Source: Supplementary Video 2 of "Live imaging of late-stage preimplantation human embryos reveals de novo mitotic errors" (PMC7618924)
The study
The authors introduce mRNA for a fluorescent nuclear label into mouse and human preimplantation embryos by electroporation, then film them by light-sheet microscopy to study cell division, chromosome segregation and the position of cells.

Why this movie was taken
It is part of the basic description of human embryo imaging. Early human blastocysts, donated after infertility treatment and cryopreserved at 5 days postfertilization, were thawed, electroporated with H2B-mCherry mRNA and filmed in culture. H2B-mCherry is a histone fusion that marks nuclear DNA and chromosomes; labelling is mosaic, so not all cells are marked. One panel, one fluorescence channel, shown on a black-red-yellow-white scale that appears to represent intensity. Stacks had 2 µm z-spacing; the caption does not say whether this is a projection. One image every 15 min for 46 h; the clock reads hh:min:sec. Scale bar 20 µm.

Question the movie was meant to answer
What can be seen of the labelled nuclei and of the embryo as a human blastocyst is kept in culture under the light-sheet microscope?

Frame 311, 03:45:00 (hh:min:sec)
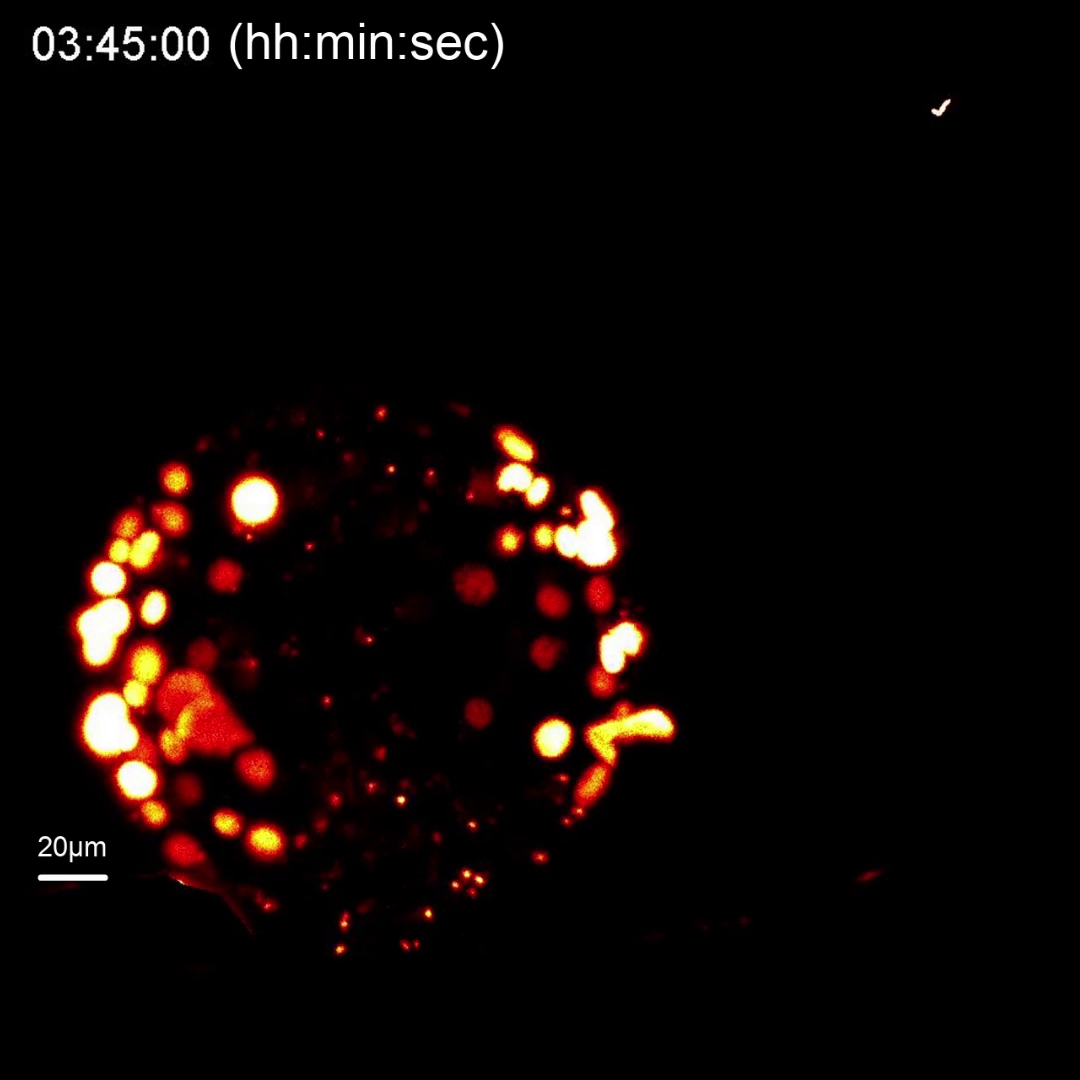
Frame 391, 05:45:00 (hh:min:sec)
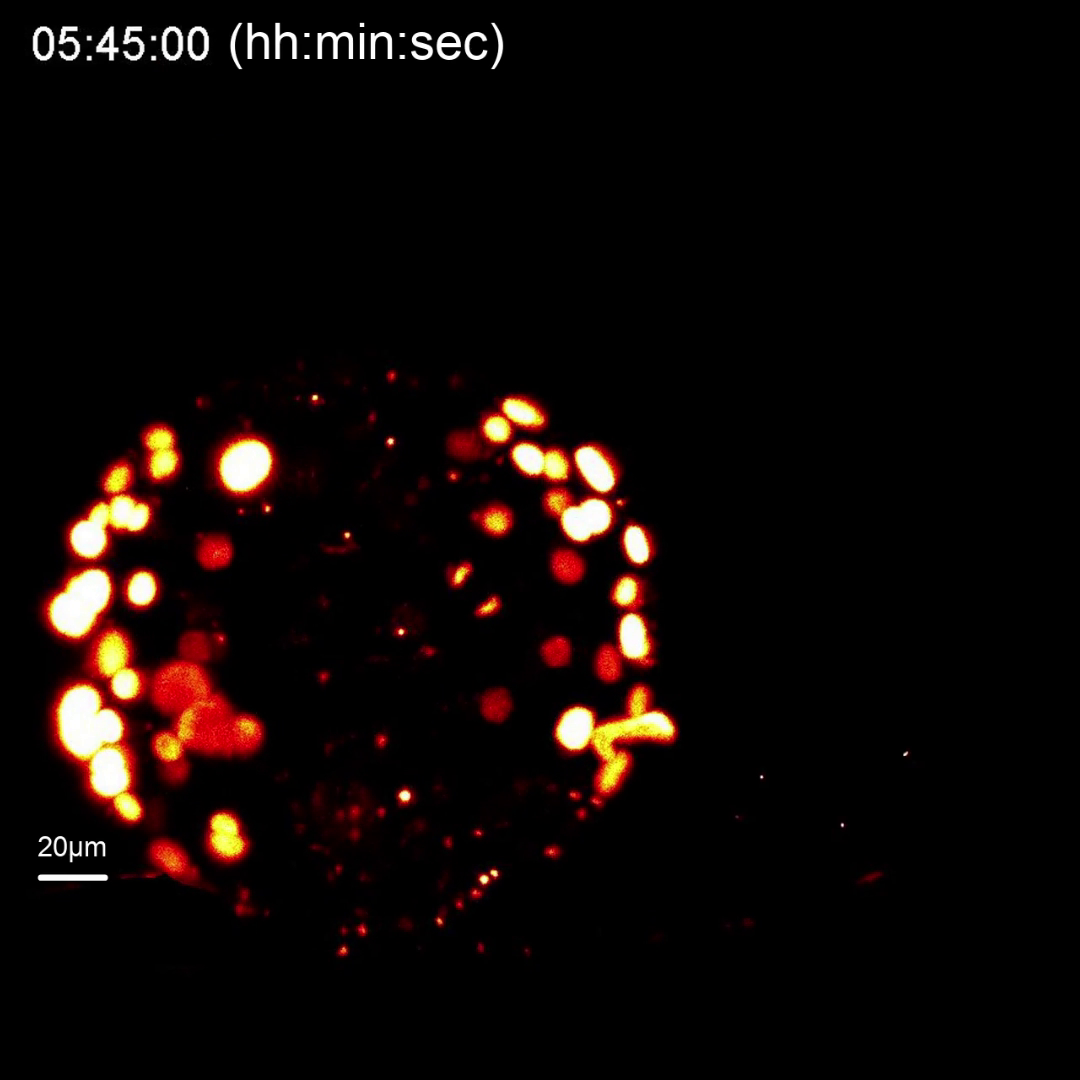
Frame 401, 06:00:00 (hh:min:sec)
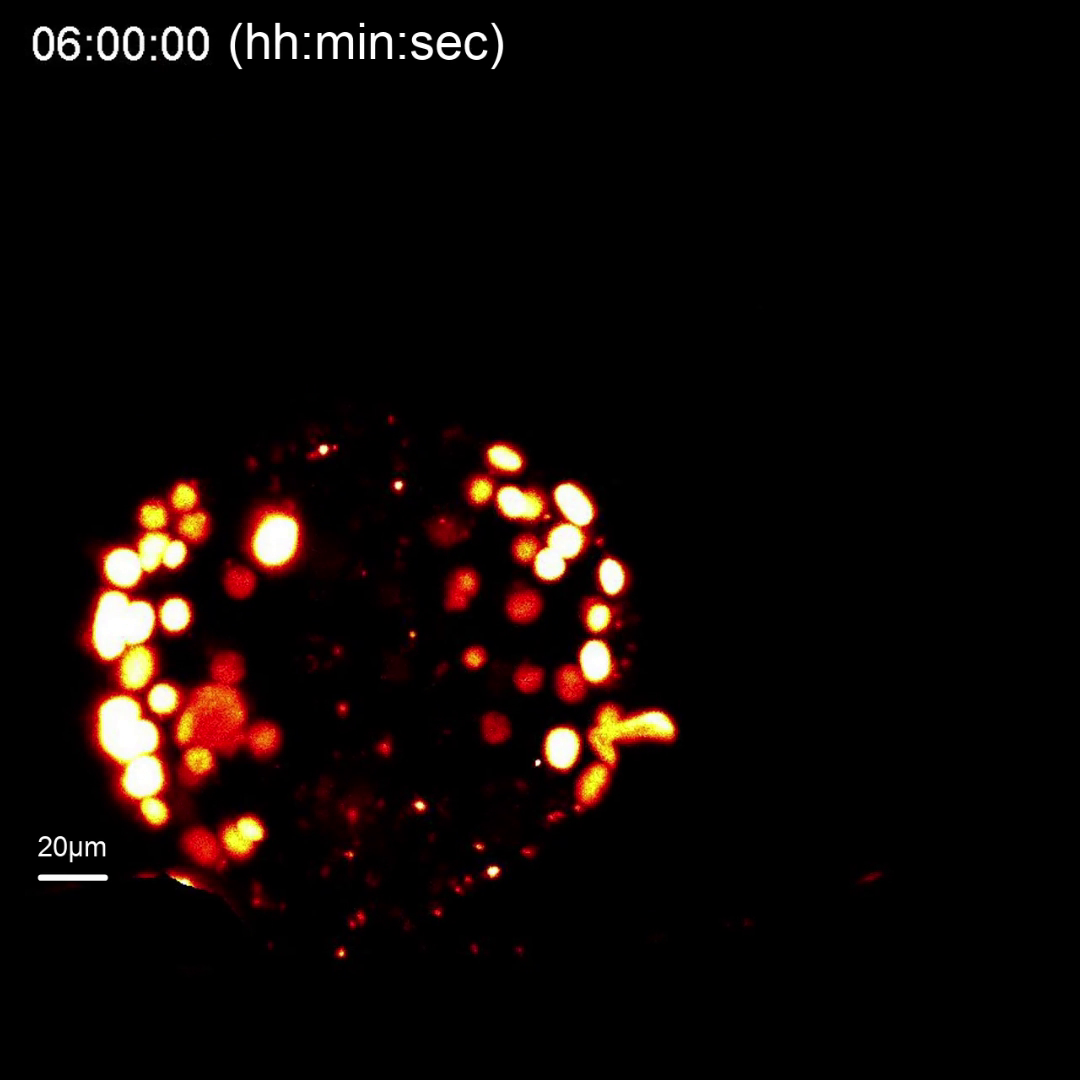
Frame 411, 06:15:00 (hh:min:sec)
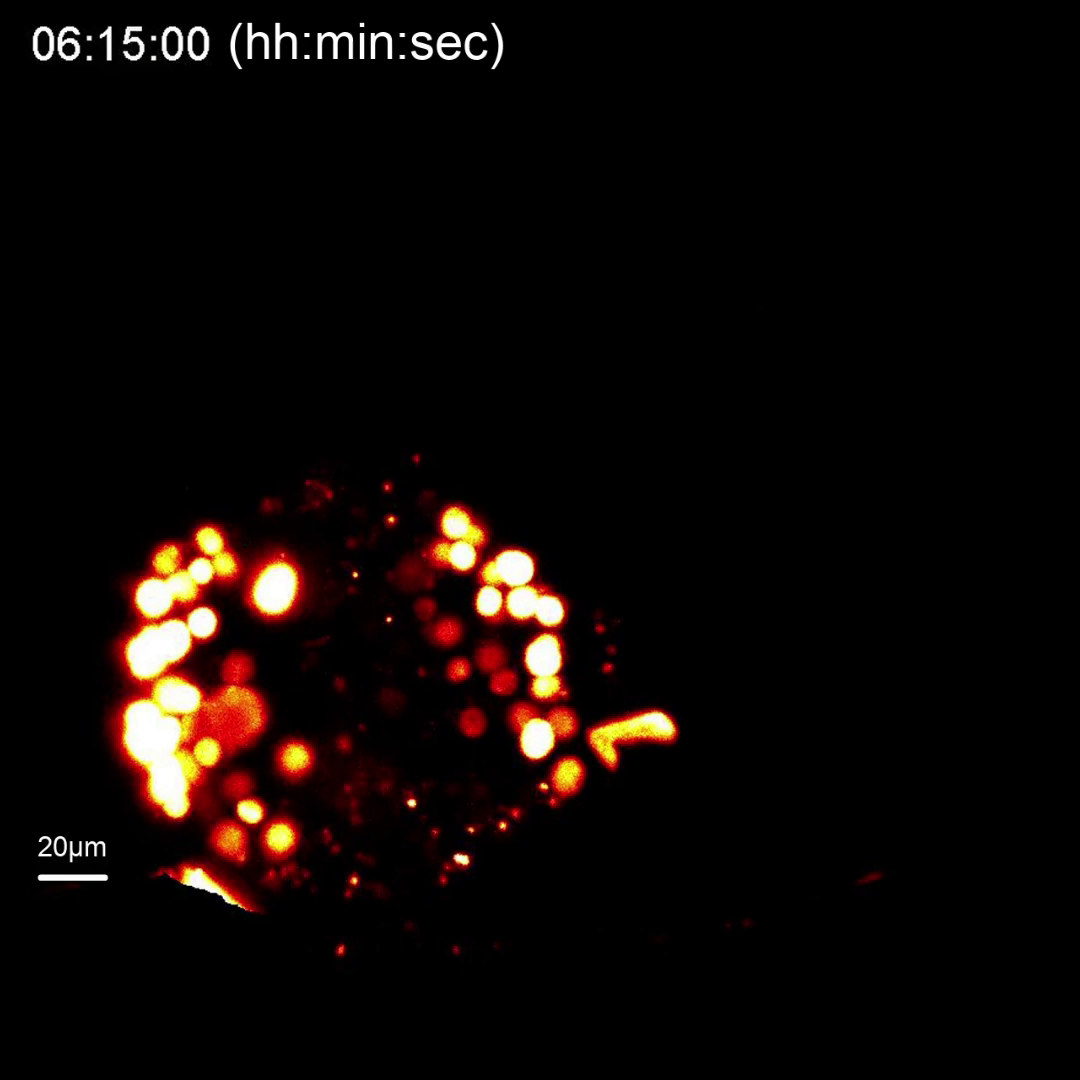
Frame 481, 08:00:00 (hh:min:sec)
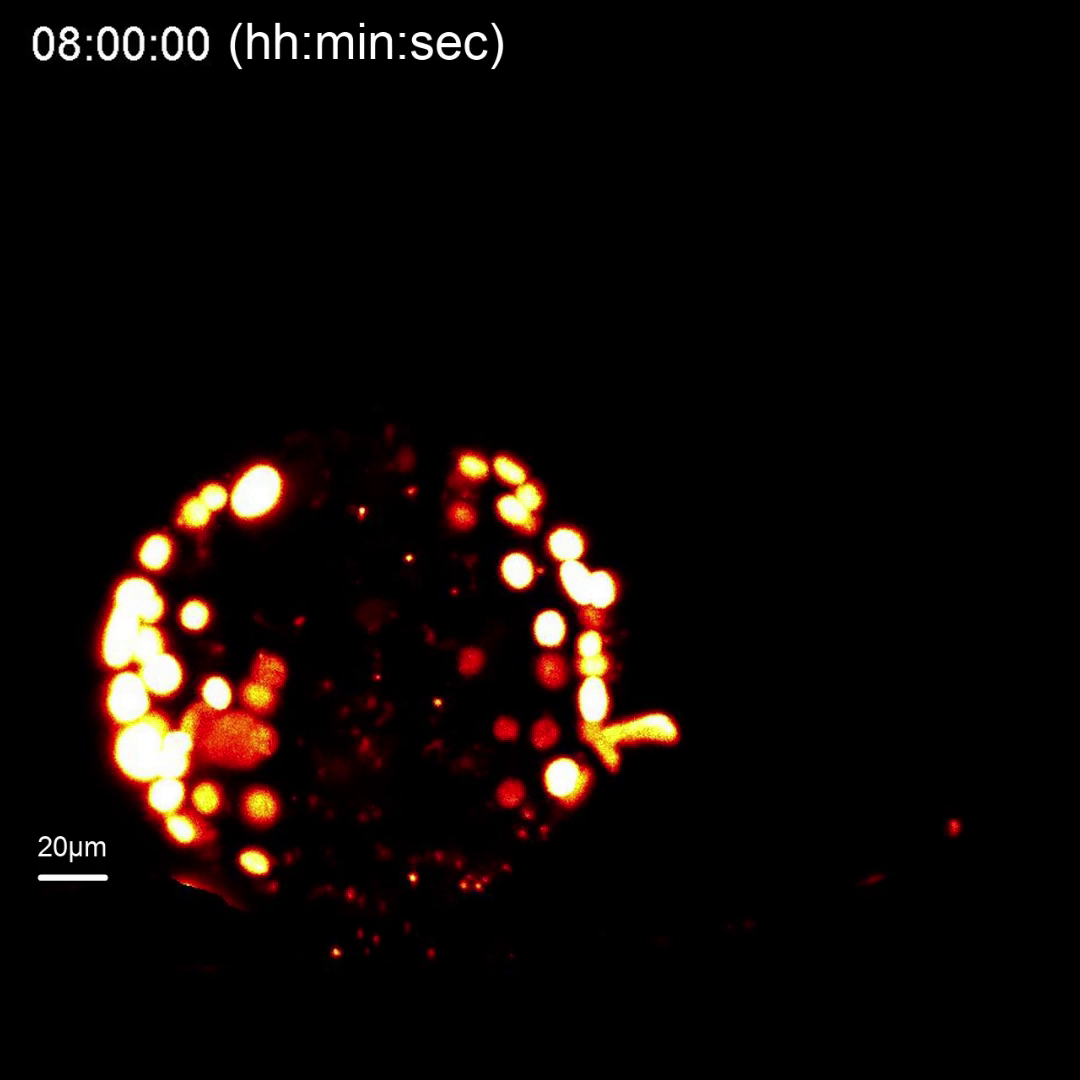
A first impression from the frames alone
The excluded body seems to keep one shape, with an edge crescent and a pointed tip, for about 45 h. At 01:15-05:45 one of the two overlapping diffuse bodies is a wedge with a brighter crescent on the side away from the cavity and a tip on the other. The body left outside at 39:45-46:00 has the same crescent, the same tip and a similar width (about 22-25 µm), at nearly the same place. If it is the same object, it barely changes form while the embryo fills, collapses and probably hatches around it. Both diffuse bodies already fluoresce at 00:00, when many nuclei are faint, and do not brighten in step with the nuclei. Inference: these are cell-sized remnants, perhaps blastomeres arrested or killed before or during freezing and excluded at compaction or cavitation. Their signal could be trapped reporter or autofluorescence rather than chromatin H2B, and the crescent could be marginated chromatin or a flattened nucleus. That changes how the word 'labelled' should be read for them.

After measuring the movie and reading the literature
An inert lump sits fixed beside the embryo
In one film of one human embryo, a cell-sized glowing lump that seems to be left behind when the embryo shrinks is the same object, of nearly unchanged outline, that was there in the first hours, fixed to its surroundings while the embryo swells, shrinks and turns past it.

Several things cannot be tested here: depth, DNA, viability and autofluorescence. This is one object in one embryo.

A human blastocyst labelled with H2B-mCherry seems to leave a diffuse, cell-sized body behind when it collapses. The first reader suspected that it was the wedge seen among the nuclei in the first hours. It is, on good evidence with a gap.

Bright nuclei cross the body, and frame-by-frame matching failed before about 20 h. Taking the darkest value of each pixel over some hours removes what moves. With drift corrected from other objects, and a free search over place, angle and mirror image, the late body's shape was found at one site and at 0° in 8 of 11 independent windows (r 0.81-0.96), agreeing within about 1.4 µm. Three windows fail: 0-1.25 h, 13-16.25 h and 16.5-18.5 h, where nuclei or a second body lie over it; at 6.25-9.5 h the mirror image scores nearly as high. Outlines before and after the gap still overlap the late one by 0.86-0.91. The body is about 22 x 16 µm.

It drifts with a speck on the floor and, until the bar moves at about 31 h, a V-shaped bar. The embryo collapses, its nuclei swing round at 19:15-19:30, and it swells past the body without carrying it along. The body is already bare at 21:15. So it was probably outside the living embryo throughout and overlapped it only in projection. The second, rounder body travels with the embryo and should not be lumped with it.

The display changes twice. Over the first 16 h the body dims slightly while total signal doubles; against the bar it rises from 0.38 to 0.46, because the bar dims faster, and crescent contrast varies 1.6-2.4. It does not build up reporter as the embryo does. Whether its light is old reporter or autofluorescence is untested.

A dead or arrested excluded cell is the likeliest identity; foil-bound debris is the serious rival. Expelled cells are well known: 112 of 175 human blastocysts in one series, others in checks. What is new is only one fluorescent, site-tracked example. The same test found no such body in the one other human film suited to it. The source text does not mention it; its figures were unavailable.

Sound but ordinary: in this film, not every glowing body in the projection is a labelled nucleus of the living embryo.

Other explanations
1. Non-embryonic debris stuck to the foil (about 30%). For: drifts with floor speck and bar, probably debris too; nothing shows that it was a cell. Against: cell-like size and shape. The bar is displaced after about 31 h and the body is not, which separates it from the bar but does not exclude this rival.
2. A cell inside the embryo expelled at a collapse or hatching (about 5%). Against: same site and angle at 1.5-12.75 h as after 18.75 h; does not follow the embryo.
3. Two look-alike objects, changing over during the poorly resolved 12.75-18.75 h (about 4%). Against: drift-corrected site within about 1.4 µm, same angle, IoU 0.86-0.89 across the gap.
4. Optical ghost or fixed camera pattern (under 2%). Against: it drifts with physical specks.
5. Live labelled cell (under 5%). Against: no movement, division or relative brightening seen; no viability test.

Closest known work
Nearest: PMC7539487 (opened): 112 of 175 human blastocysts in time-lapse expelled debris or fragments, left in the zona after hatching. Same: inert material beside a human blastocyst. Differs: brightfield and DNA analysis, no fluorescence, no fixed-place track.
PMC10310642 (opened): arrested cells/debris left in the zona, 18 of 21 chromosomally abnormal.
PMC9883889 (opened): 153 of 281 morulae partly compacted with excluded or extruded blastomeres.
PMC8356461 (opened): expelled debris of human blastocysts, genetic tests.
PMC7813684 (opened): bovine; fragments in the perivitelline space of over 42% of expanded blastocysts, hard to see after expansion.
Left as new: only one fluorescent example in an H2B-mCherry film, followed by site and outline. All were read in passages, not in full.

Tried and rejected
Single-frame matching over a wide area failed before about 20 h (mirror scores as high); local single-frame matching was weak and interior-only matching did not discriminate. Uncorrected minimum-image matching gave 0° in all but one window, but its windows overlapped and the search was confined to about 30 px around the final site, so the free, drift-corrected, non-overlapping test of a check replaces it; there 3 of 11 windows fail. First bar measurements used a wrong box or crashed; redone in a check. Bar fits after 31 h are invalid because the bar moves. The early outline in a check merged with nuclei; a fixed threshold on drift-corrected minima resolved it.

